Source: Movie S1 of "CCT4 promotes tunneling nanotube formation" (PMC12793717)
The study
The authors express fluorescently tagged CCT4, in a form that is not incorporated into the chaperonin complex, in cultured mammalian cells. They ask whether it affects tunneling nanotubes (thin membranous channels connecting cells) and the cytoskeleton.

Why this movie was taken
It is the control for a companion movie of cells expressing mCherry-CCT4. Live mouse neuroblastoma Neuro2A cells were transfected with mCherry alone and GFP-αtubulin, and imaged on a Zeiss LSM710 confocal microscope. Green is GFP-αtubulin, which reports tubulin and microtubules; the mCherry channel is not visible in the frames supplied. Single panel, 40 frames, 512 by 512 pixels. The frames supplied carry no label, clock or scale bar, and the frame interval and pixel size are not stated for this movie. It was identified from the file number and caption; the companion movie is also described as green GFP-αtubulin.

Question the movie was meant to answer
How is GFP-tubulin distributed in a control cell expressing mCherry alone, and does that distribution or the cell's shape change over time?

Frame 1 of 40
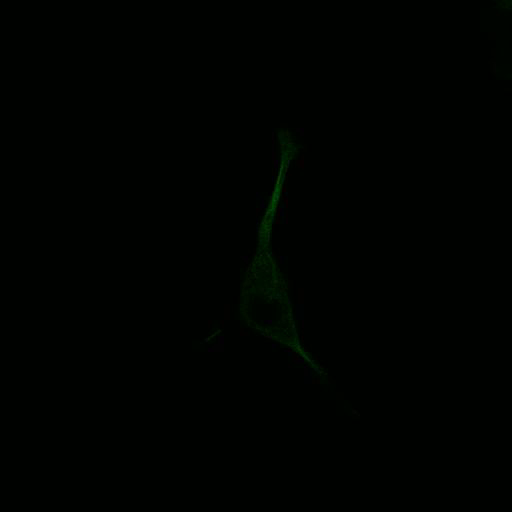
This Neuro2A neuroblastoma cell is polarised and neurite-bearing, its shape supported by microtubules. αβ-tubulin dimers add to and leave microtubule ends, so a stable-looking array can keep turning over; bundled microtubules stiffen a process and serve as tracks for transport, while actin drives protrusion at its tip. From other work, the CCT chaperonin folds newly made tubulin and actin, and some of its subunits may also act on the cytoskeleton outside the complex. This control cell should carry mCherry alone, so it shows how tubulin and cell shape behave without extra CCT4.

At the start, the cell extends a long, thick process from one pole and a thinner one from the other. GFP-αtubulin is strongest along the shaft of the long process, consistent with closely packed, aligned microtubules. That process widens into a dim fan at its tip, probably a growth cone, where bundles would splay apart. In the cell body, tubulin forms a weak, grainy haze of free dimers and unresolved microtubules around the nucleus, which excludes it. A short tubulin-positive segment beside the soma may belong to another cell's process crossing the focal plane. One frame cannot tell whether either process is growing, holding or retracting.

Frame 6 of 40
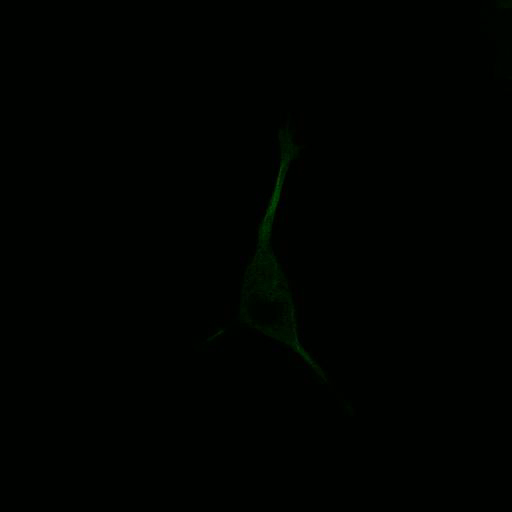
The cell holds its polarised shape, with its microtubule array apparently stable in bulk: the aligned tubulin along the long process keeps its course and width, and the soma and nuclear outline stay in place. Stability at this scale does not mean the polymer is static. Tubulin's fine texture in the soma shifts from frame to frame, which may reflect microtubule turnover and movement but is too close to noise to show it.

At the presumed growth cone, a very faint tubulin-positive wisp reaches ahead of the fan by the last two frames. A few microtubules may be exploring newly protruded cytoplasm, although the tip could also have tilted into focus.

The thinner process changes at its far end. Beyond the stretch that is clearly in focus and a dim gap, a barely visible patch of tubulin gathers into a small spot in line with the process. This is probably the swollen tip of the process coming into focus or collecting tubulin. Its signal is too weak at first to tell whether the tip moves. The long process does not retract, and tubulin shows no clear redistribution between soma and processes in this control cell so far.

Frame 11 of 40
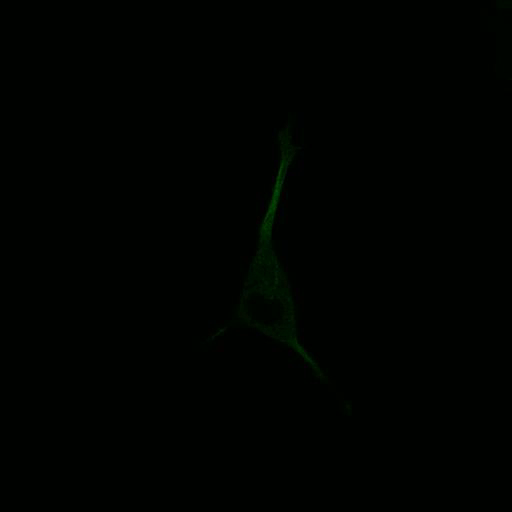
The cell keeps its long microtubule-rich process at nearly the same length and course, while the soma margin subtly reshapes on the side facing the short tubulin-positive segment. By the last two frames, that corner of the soma tapers outward and faint tubulin signal nearly bridges the gap to the segment. I earlier suggested that the segment might belong to another cell; it now looks more like a thin third process of this one. Microtubules may be entering the base of an existing process, or the base may simply have moved into the focal plane; a contact with a neighbour is not excluded.

At the presumed growth cone, the faint forward wisp persists, which makes a one-frame fluctuation less likely, but it does not clearly advance. The fan looks more divided, perhaps as splayed microtubules reposition with the actin-rich edge. Tubulin remains concentrated in the process shaft, with no large-scale redistribution or retraction.

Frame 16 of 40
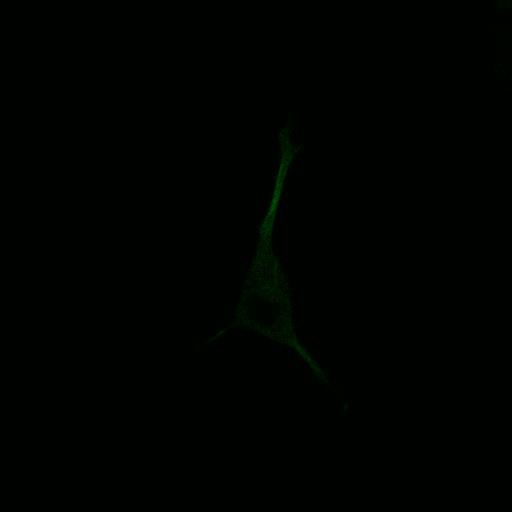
The cell keeps its three-pole shape, and its soma now appears drawn slightly toward the third process. That corner stays tapered, with faint tubulin continuing toward the thin segment, which strengthens the reading that the segment belongs to this cell. The opposite soma margin moves inward very slightly while the nuclear outline barely shifts, so this could be a small change in tension between adhesions, though a focus change would look similar.

A faint linear tubulin streak runs lengthwise between the nucleus and the base of the long process and recurs through the interval. It is probably a microtubule bundle linking the perinuclear region to the shaft, and its persistence sets it apart from the flickering grain around it.

The presumed growth cone now reads more clearly as a fork, consistent with microtubules splayed into two branches, but neither branch clearly advances. The long process neither lengthens nor retracts, and tubulin remains concentrated in its shaft.

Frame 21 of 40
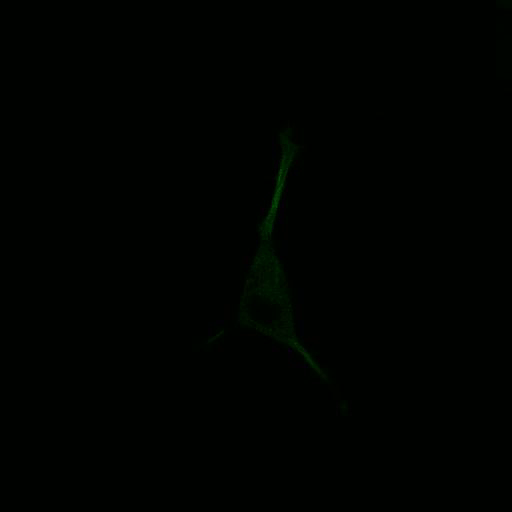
The cell keeps its three-pole layout, but the junction between soma and long process now narrows. From about frame 19 to 21, tubulin signal thins by roughly a third into a dim neck just below a small swelling at the shaft's base, while the shaft beyond keeps its strong aligned signal. Actomyosin tension could be drawing cytoplasm out of this neck, or the neck could be bending out of the focal plane; the microtubules need not have broken.

The soma corner facing the third process becomes rounder, reversing its earlier taper, and the tubulin bridge to that segment fades to a barely detectable haze. The segment itself stays, so this may be a change in adhesion or height at its base rather than retraction. The streak between nucleus and long process can still be followed, which supports a lasting microtubule bundle there even while the neck above it thins.

At the presumed growth cone, the forward wisp fades at frame 20 and is gone at frame 21, while the fork behind it keeps its place. Microtubules or thin cytoplasm may have withdrawn from the leading edge. Because the soma and shaft hold their brightness, general bleaching is an unlikely cause, but a slight focus shift could dim several thin features together.

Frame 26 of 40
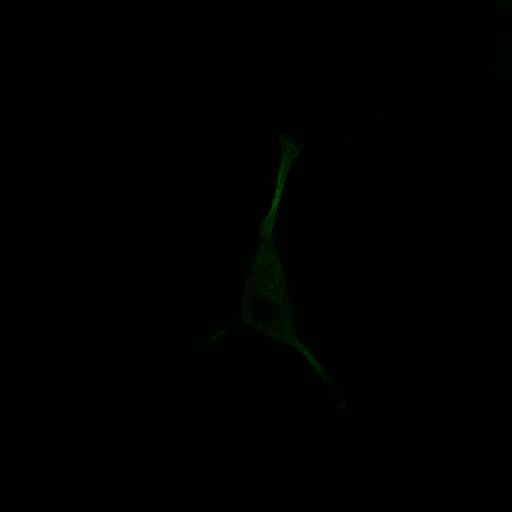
The neck between the soma and the long process thins further to about frame 23, then partly recovers by frame 26 without severing. Faint tubulin signal runs through it beneath the swelling at every point, and the shaft beyond keeps its strong aligned array. A neck that dims and regains signal argues against progressive constriction or microtubule breakage; cytoplasm may be shifting in and out of it, or it may dip below the focal plane.

The soma becomes slightly slimmer as its margin on the third-process side moves inward over several frames, and the nuclear shadow becomes about a fifth smaller in area by frame 26. Mild cortical contraction could do this, but an optical section at a different height through soma and nucleus would look the same. The third segment stays, joined to the soma by no more than a very faint haze.

At the presumed growth cone, tubulin withdraws from the leading part: signal in the outer fan falls by about a third, and the visible edge draws back a short way, leaving a blunter, uneven end. The base of the fan keeps its tubulin, so the loss is confined to the tip and is not bleaching. Microtubules may have pulled back from the edge, or the edge may have lifted; the actin-rich margin itself is unlabelled. The thinner process holds its tubulin, so neither main process collapses.

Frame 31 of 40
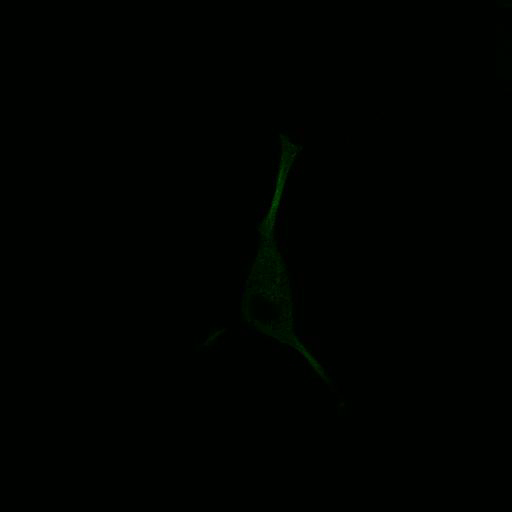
The cell keeps its shape, so the slimming of the soma does not continue as a steady contraction. The soma's margins hold or sit very slightly wider. The nuclear shadow regains only a little of its width and stays smaller than at frame 21, which fits a change in the height of the optical section through the nucleus at least as well as a change in the nucleus itself.

The presumed growth cone settles into two unequal corners, one broad and well filled, the other thinning to a narrow point. Tubulin in its leading part falls a little further while the fan's base keeps its signal, so the withdrawal from the edge slows but does not reverse. Microtubules may be holding in the broad branch while the narrow one empties, though tilt of this thin region could contribute.

At the neck, tubulin still joins soma and shaft at a steady level, and the swelling looks slightly flatter and more diffuse. The third segment blurs and its signal shifts a little farther from the soma, while the last faint haze between them disappears. The segment may be sliding or drifting out of focus; growth is less likely. The long shaft retains the strongest aligned tubulin.

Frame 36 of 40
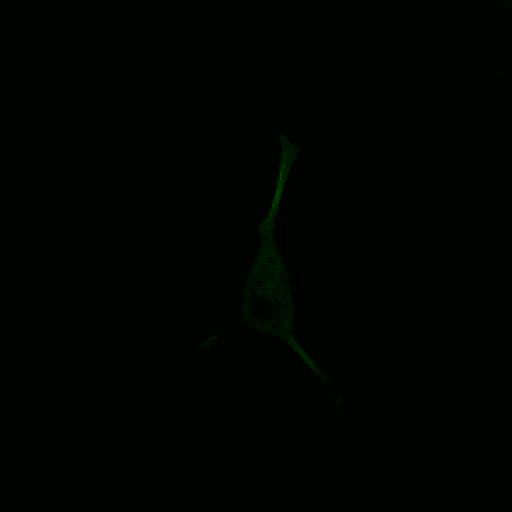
The cell keeps its polarity, but the soma draws in around the base of the thinner process. The soma margin beneath the nucleus moves inward gradually, mostly over frames 34 to 36, so the broad taper into that process becomes a more abrupt junction. Cortical actomyosin tension, or loosening of adhesion under this corner, could pull cytoplasm back while bundled microtubules keep the process intact. The nuclear shadow shrinks slightly, so a focus shift may contribute.

The base of the long process begins to lose tubulin signal, by about a quarter just above the swelling between frames 31 and 36. The soma and the shaft nearest the growth cone stay as bright, so this is a local change and not bleaching. Microtubules may be thinning out or spreading apart there, or this stretch may be lifting from the focal plane.

The spot at the end of the thinner process lies closer to the soma than at the start, and the gap before it begins to fill with faint tubulin. It is probably the tip of this process, drawing back slowly as the process straightens. The third segment lies farther from the soma, so its link to this cell remains unproven. The swelling at the neck is better defined again, with tubulin still running through. The presumed growth cone holds its two corners without advancing.

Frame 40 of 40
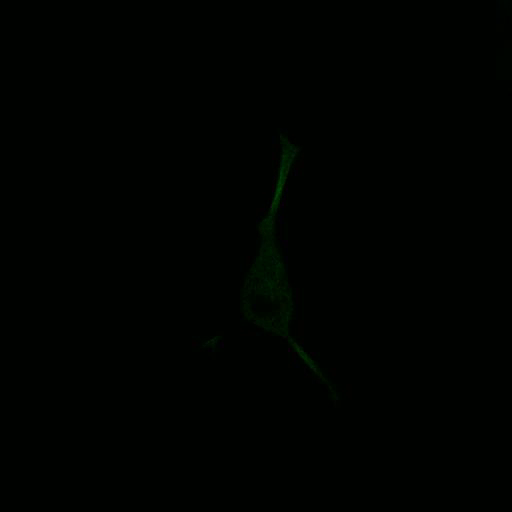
The cell ends the movie still polarised, with its densest aligned tubulin in the long process, while the thinner process changes at both ends. At its base, the soma draws to a narrower point and tubulin dims at the junction by frame 40. Continued cortical tension could thin this neck, though the process may simply leave focus there; one dim frame does not show severing. Distally, faint tubulin now fills the gap to the terminal spot, which confirms that the spot belongs to this process. The spot continues toward the soma and ends about a fifth closer than at frame 6, so the process is retracting at its tip or settling as it straightens; it is not growing. From other work, myosin II drives neurite retraction in developing neurons (PMC13538037), but no motor is labelled here.

At the base of the long process, tubulin dims further, to roughly two thirds of its level before frame 31, while the shaft nearest the growth cone and the soma keep theirs. The nuclear shadow also flattens over the last three frames, so part of these changes may come from a shift in focal height. The growth cone does not advance, and the third segment remains unconnected. Across the movie, this control cell makes slow local shape changes and loses tubulin signal at one shaft base and one tip, without general redistribution or collapse of its main processes; without a time scale, rates remain unknown.

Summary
This Neuro2A cell keeps a polarised shape in which aligned microtubules stiffen its processes, while actomyosin and adhesion probably set the outline of the soma and tips. Microtubules can turn over within such an array without the array visibly changing. At frame 1, GFP-αtubulin is densest in the long process, hazy in the soma and excluded from the nucleus; a thin streak, probably a microtubule bundle, links the perinuclear region to the long process and can be followed in averaged frames throughout. A faint wisp leads the presumed growth cone from about frame 5 to 19 and is gone by frame 21. Tubulin then withdraws from the leading fan, mostly between frames 21 and 26, leaving two unequal corners that never advance. A swelling and dim neck form at the base of the long process around frames 19 to 21; the neck is faintest near frame 23 and partly recovers, and tubulin still runs through at frame 40. From about frame 32, the shaft base itself dims. The thinner process draws back slowly at its tip, and from frames 34 to 40 the soma also pulls in from its base. Both main processes persist. Cortical tension could explain the soma and tip changes, but myosin, actin and adhesions are unlabelled.

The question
The movie answers this partly. GFP-αtubulin is concentrated along the long process, weaker and grainy in the soma, and low in the nucleus; this holds in frames 1, 11, 21, 31 and 40. Within that pattern, tubulin signal changes locally: it falls in the leading growth cone (frames 21 to 31) and, by about a third, at the base of the long shaft (31 to 40), while the soma and the shaft nearest the growth cone keep their level. Cell shape also changes locally: the neck of the long process (19 to 26), the growth cone (1, 21, 31), the soma corner facing the separate segment (11 to 23) and both ends of the thinner process (31 to 40). There is no wholesale redistribution or collapse. One optical section, weak compressed signal, possible focal drift and no time scale limit the answer. The nuclear shadow shrinks over the movie, so the plane through the cell may be changing. The movie cannot confirm mCherry expression or, alone, show any CCT4 effect.

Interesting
First, the base of the long process changes from bright, aligned tubulin at frame 1 to a dimmer, one-sided swelling at frame 40. The steady soma and distal shaft argue against bleaching. Microtubules may be locally rearranged or less tightly bundled, or the base may have left focus. The change is clear; its cause is uncertain. Z-stacks with a membrane marker and EB3 comets would separate these.

Second, the thinner process shortens at its tip by about a fifth after frame 6, while the soma later withdraws from its base and the microtubule-rich shaft between them survives. Its microtubules may resist contraction. In developing neurons, myosin II drives neurite retraction (PMC13538037). I am fairly sure of the movement, much less of the mechanism. Imaging myosin II and adhesions, with blebbistatin or low-dose nocodazole, would test it.

Third, the separate tubulin-positive segment is joined to the soma by a thin tubulin line around frames 13 to 19, then loses that line and shifts away. It could be a third process, a neighbour's process or a cell-to-cell connection; I cannot tell which. Three-dimensional membrane and actin imaging would show where it connects and whether it hovers above the substrate, as tunneling nanotubes do in culture (PMC5180355).

